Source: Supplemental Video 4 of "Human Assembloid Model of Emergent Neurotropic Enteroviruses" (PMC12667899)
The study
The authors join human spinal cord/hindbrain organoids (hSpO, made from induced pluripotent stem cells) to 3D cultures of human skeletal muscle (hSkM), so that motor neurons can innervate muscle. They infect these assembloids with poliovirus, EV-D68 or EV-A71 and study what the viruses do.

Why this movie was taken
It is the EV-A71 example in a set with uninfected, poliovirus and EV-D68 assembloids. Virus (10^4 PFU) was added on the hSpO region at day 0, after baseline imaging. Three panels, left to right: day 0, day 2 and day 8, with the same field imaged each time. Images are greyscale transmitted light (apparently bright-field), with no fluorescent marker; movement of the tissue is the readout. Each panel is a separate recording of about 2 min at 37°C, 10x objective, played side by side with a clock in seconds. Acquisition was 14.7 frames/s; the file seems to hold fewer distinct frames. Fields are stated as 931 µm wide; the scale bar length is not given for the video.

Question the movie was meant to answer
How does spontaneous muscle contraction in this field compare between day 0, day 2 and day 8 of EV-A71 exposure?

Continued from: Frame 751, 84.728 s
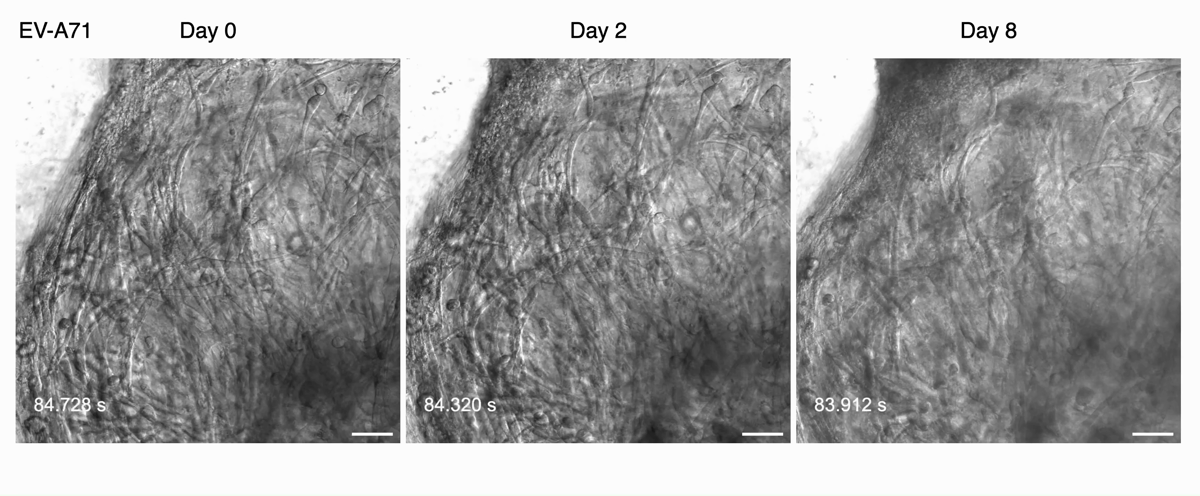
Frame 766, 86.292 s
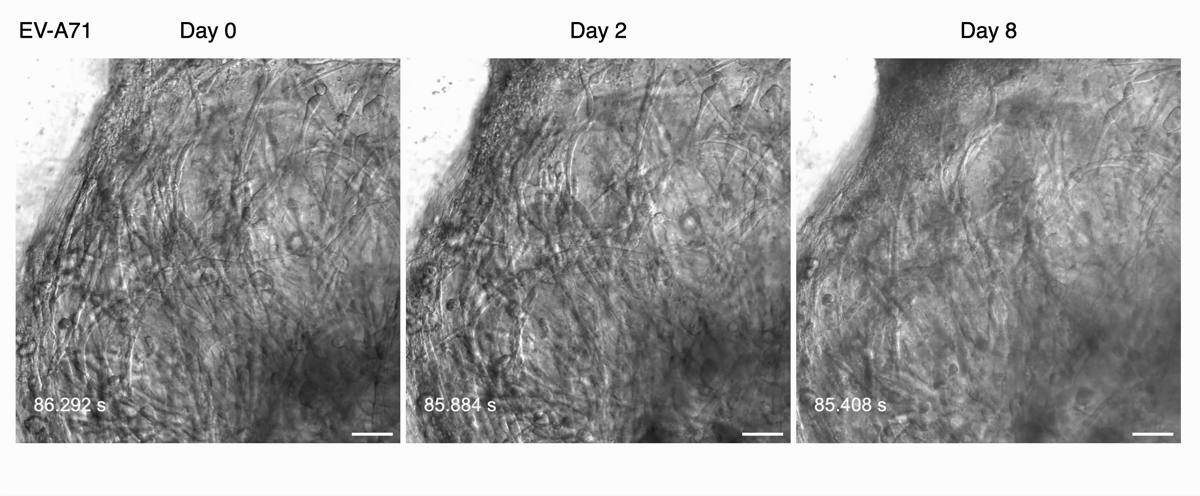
The day 2 muscle contracts once in this short stretch. Near 85.2 s, the oblique fibres shorten and recoil in a single pull lasting about 0.6 s, a weaker event than their largest ones. Contractions of graded size in the same fibres probably mean that the number of fibres recruited, or the number of nerve impulses per volley, varies from one to the next.

At day 0, the interior strand and the fibres near the free edge relax from their last pull and return to place, and the dense part of the tissue gives a brief tug near 85.6 s. The oblique fibres there stay at rest.

The day 8 fibres and rounded cells do not move. Calcium release too weak or too local to move the gel would stay invisible, so electrical silence cannot be claimed; what is absent is visible shortening.

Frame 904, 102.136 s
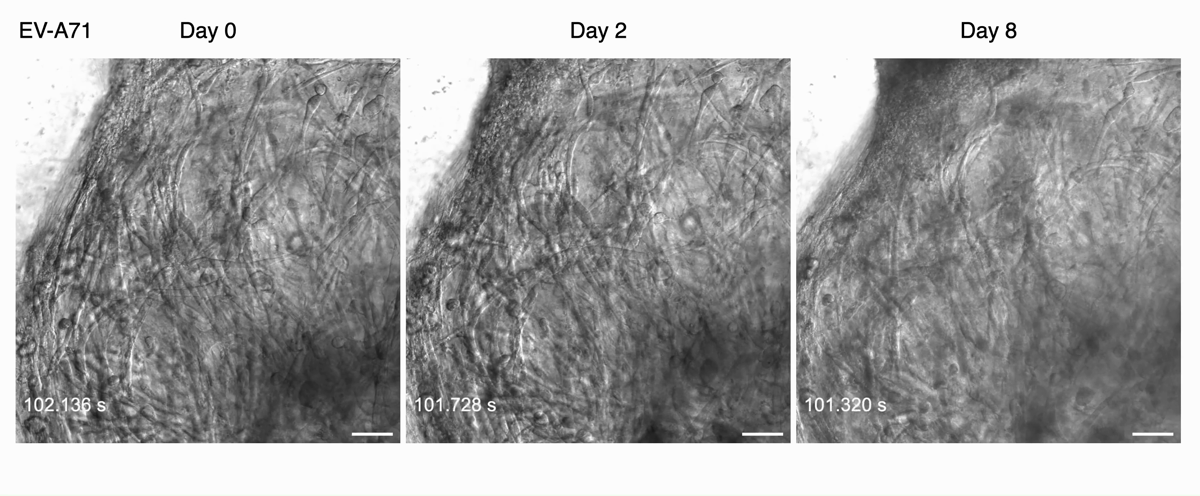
The day 0 interior strand settles into a run of repeated pulls. It contracts eight times between about 89.4 and 101.6 s, most of them 1 to 2 s apart, and the pulls shrink to little more than half their first size. Incomplete relaxation, fatigue or fewer fibres recruited per event could reduce them. The oblique fibres beside it hardly move, so the rhythm belongs to this strand, set by its own axon or by the fibre itself.

At day 2, the oblique fibres contract at about 87.4, 88.5, 91.3, 98.4 and 100.5 s, with a rest of some 7 s between the third and fourth.

The day 8 tissue remains still for the whole 16 s. A field that was active before virus and is active two days later leaves clear room to see a loss, and day 8 shows one.

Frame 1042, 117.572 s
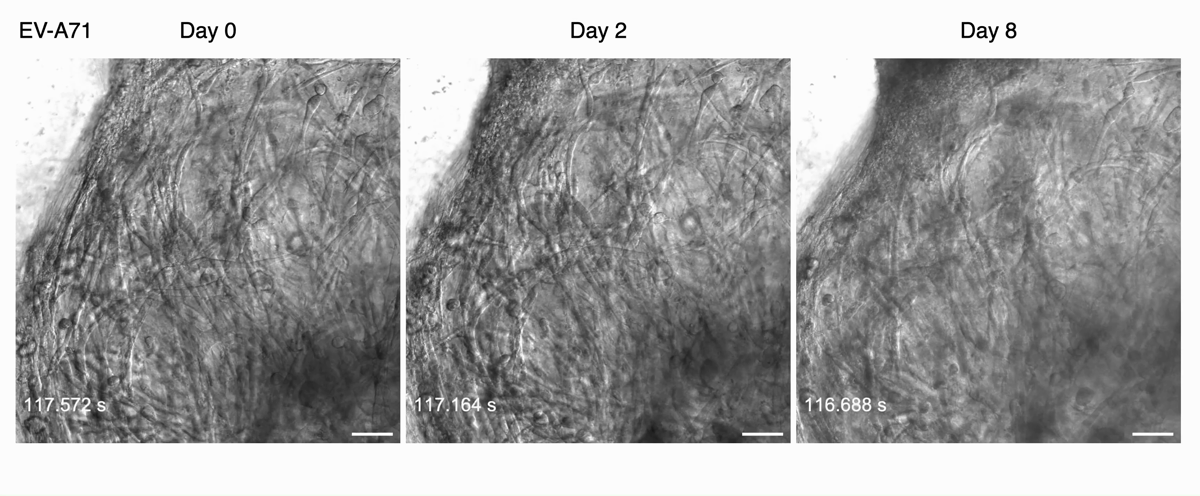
The day 0 strand quickens and then fades. It pulls about every 1.2 s from roughly 102.7 to 111.9 s, in smaller movements than before, and has nearly stopped by about 115 s. Faster, weaker pulls are what a fibre would give if each activation began before the last had fully relaxed. Fibres near the free edge add a pull near 103.4 s.

At day 2, the oblique fibres contract at about 105.4, 109.0 and 113.6 s, the last drawing tissue in by about 3.3 µm, close to the largest of the recording. This muscle shows no sign of tiring.

The day 8 fibres are still. They have stayed indistinct throughout while nothing moved, so motion is not blurring them. Thickening, remodelling, cell damage or a different focus could soften them, but movement even a quarter as large as at day 0 should still have been visible.

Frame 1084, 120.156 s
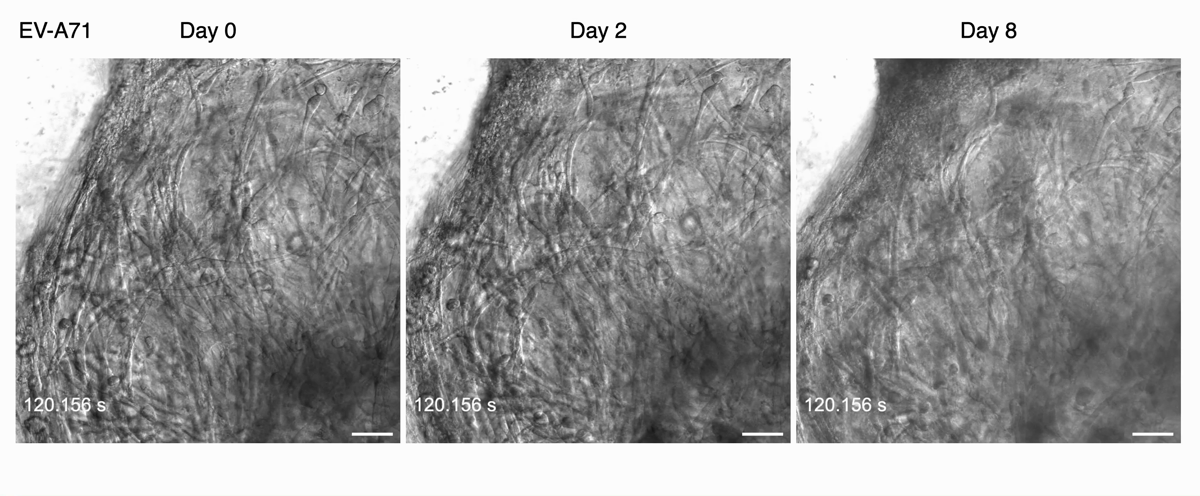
The recordings end with the muscle near rest. At day 0, fibres between the free edge and the interior arc give one more small pull near 118 s. At day 2, the oblique fibres, which finished relaxing a few seconds earlier, lie still, a pause no longer than others at that age. Each recording holds its last image once it reaches 120.156 s, so the stillness after that is not physiological.

Over the full 2 min, the muscle contracted repeatedly before virus and two days after exposure, and not visibly at day 8. Because the earlier panels supply an active baseline, the day 8 stillness is a real loss of spontaneous contraction in this field. Where the chain failed is not visible: motor neurons may have stopped firing or died, transmission may have failed, or the fibres themselves may no longer respond.

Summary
In these assembloids, motor neurons in the spinal cord/hindbrain organoid can innervate skeletal muscle. Acetylcholine depolarises the fibres, calcium leaves the sarcoplasmic reticulum, and the fibres shorten and pull on the surrounding gel. In a similar human assembloid, curare stopped spontaneous contraction and muscle alone did not contract (PMC12590865), so nerve drive is probable here, though this movie cannot prove it.

Before virus, the muscle contracts in small groups that act at different times. Oblique fibres beside the interior arc contract 13 times, at 25.7–53.0 s and once at 69.0 s, drawing tissue in by about 2 µm for under a second. A neighbouring strand pulls repeatedly from 10.6 s, in its longest run from about 89 to 112 s, and fibres near the free edge make slower pulls.

At day 2 the same oblique fibres are already contracted as the recording starts, then give about 34 further peaks up to 113.6 s, the largest moving tissue about 3.5 µm. They rest for up to about 7 s between bouts and recoil fully. Fibres along the free edge sometimes shift with them.

At day 8 no contraction is visible in 2 min. The fibres are also less distinct and the upper margin denser.

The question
Spontaneous contraction is present at day 0, persists at day 2 and is not visible at day 8. In the oblique fibres, day 2 is more active than day 0, with more and larger contractions, though other day 0 groups, such as the interior strand, no longer move independently. The clearest evidence is the day 0 run at 39.3–53.0 s, the day 2 contractions at about 14.6, 17.1 and 113.6 s, and the flat day 8 recording throughout. Movement a quarter as large as at day 0 would have shown at day 8, despite its lower contrast.

In the companion movies, uninfected muscle still contracts at day 8, while muscle exposed to poliovirus or EV-D68 is almost or completely still. Loss through ageing alone is therefore unlikely, and EV-A71 is the probable cause. The movie does not show whether motor neurons, synapses or fibres failed, nor when between days 2 and 8. It is one field of one assembloid, so the day 2 increase may be ordinary variation.

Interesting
1. The muscle still contracts strongly two days after exposure. In other human neuromuscular organoids, EV-A71 RNA replication at 72 h was mainly in neurons (PMC13517452). The motor circuit may therefore stay working until enough motor neurons are lost or silenced; that is a guess. Recordings each day from day 2 to day 8, with staining for motor neurons and viral protein, would time the loss. At day 8, stimulating neurons and muscle separately would locate it.

2. The same oblique fibres contract in the same pattern at day 0 and day 2, while the interior strand and the fibres near the free edge follow their own timing at day 0. These could be small groups of fibres served by different axons, or self-firing fibres. I am confident of the separate timing but not of its cause. Calcium imaging of neurons and fibres together, with and without curare, would distinguish them.

3. By day 8 the fibres look less distinct and the upper margin denser, yet the arc in the upper interior is still recognisable. Function is lost while much of the local scaffold remains, which favours a failure of drive or excitability over wholesale muscle loss, although the fibres may be damaged without disappearing. I am fairly confident of the appearance; focus may contribute. Focal stacks with staining for myosin heavy chain, acetylcholine receptors and cell death would test this.

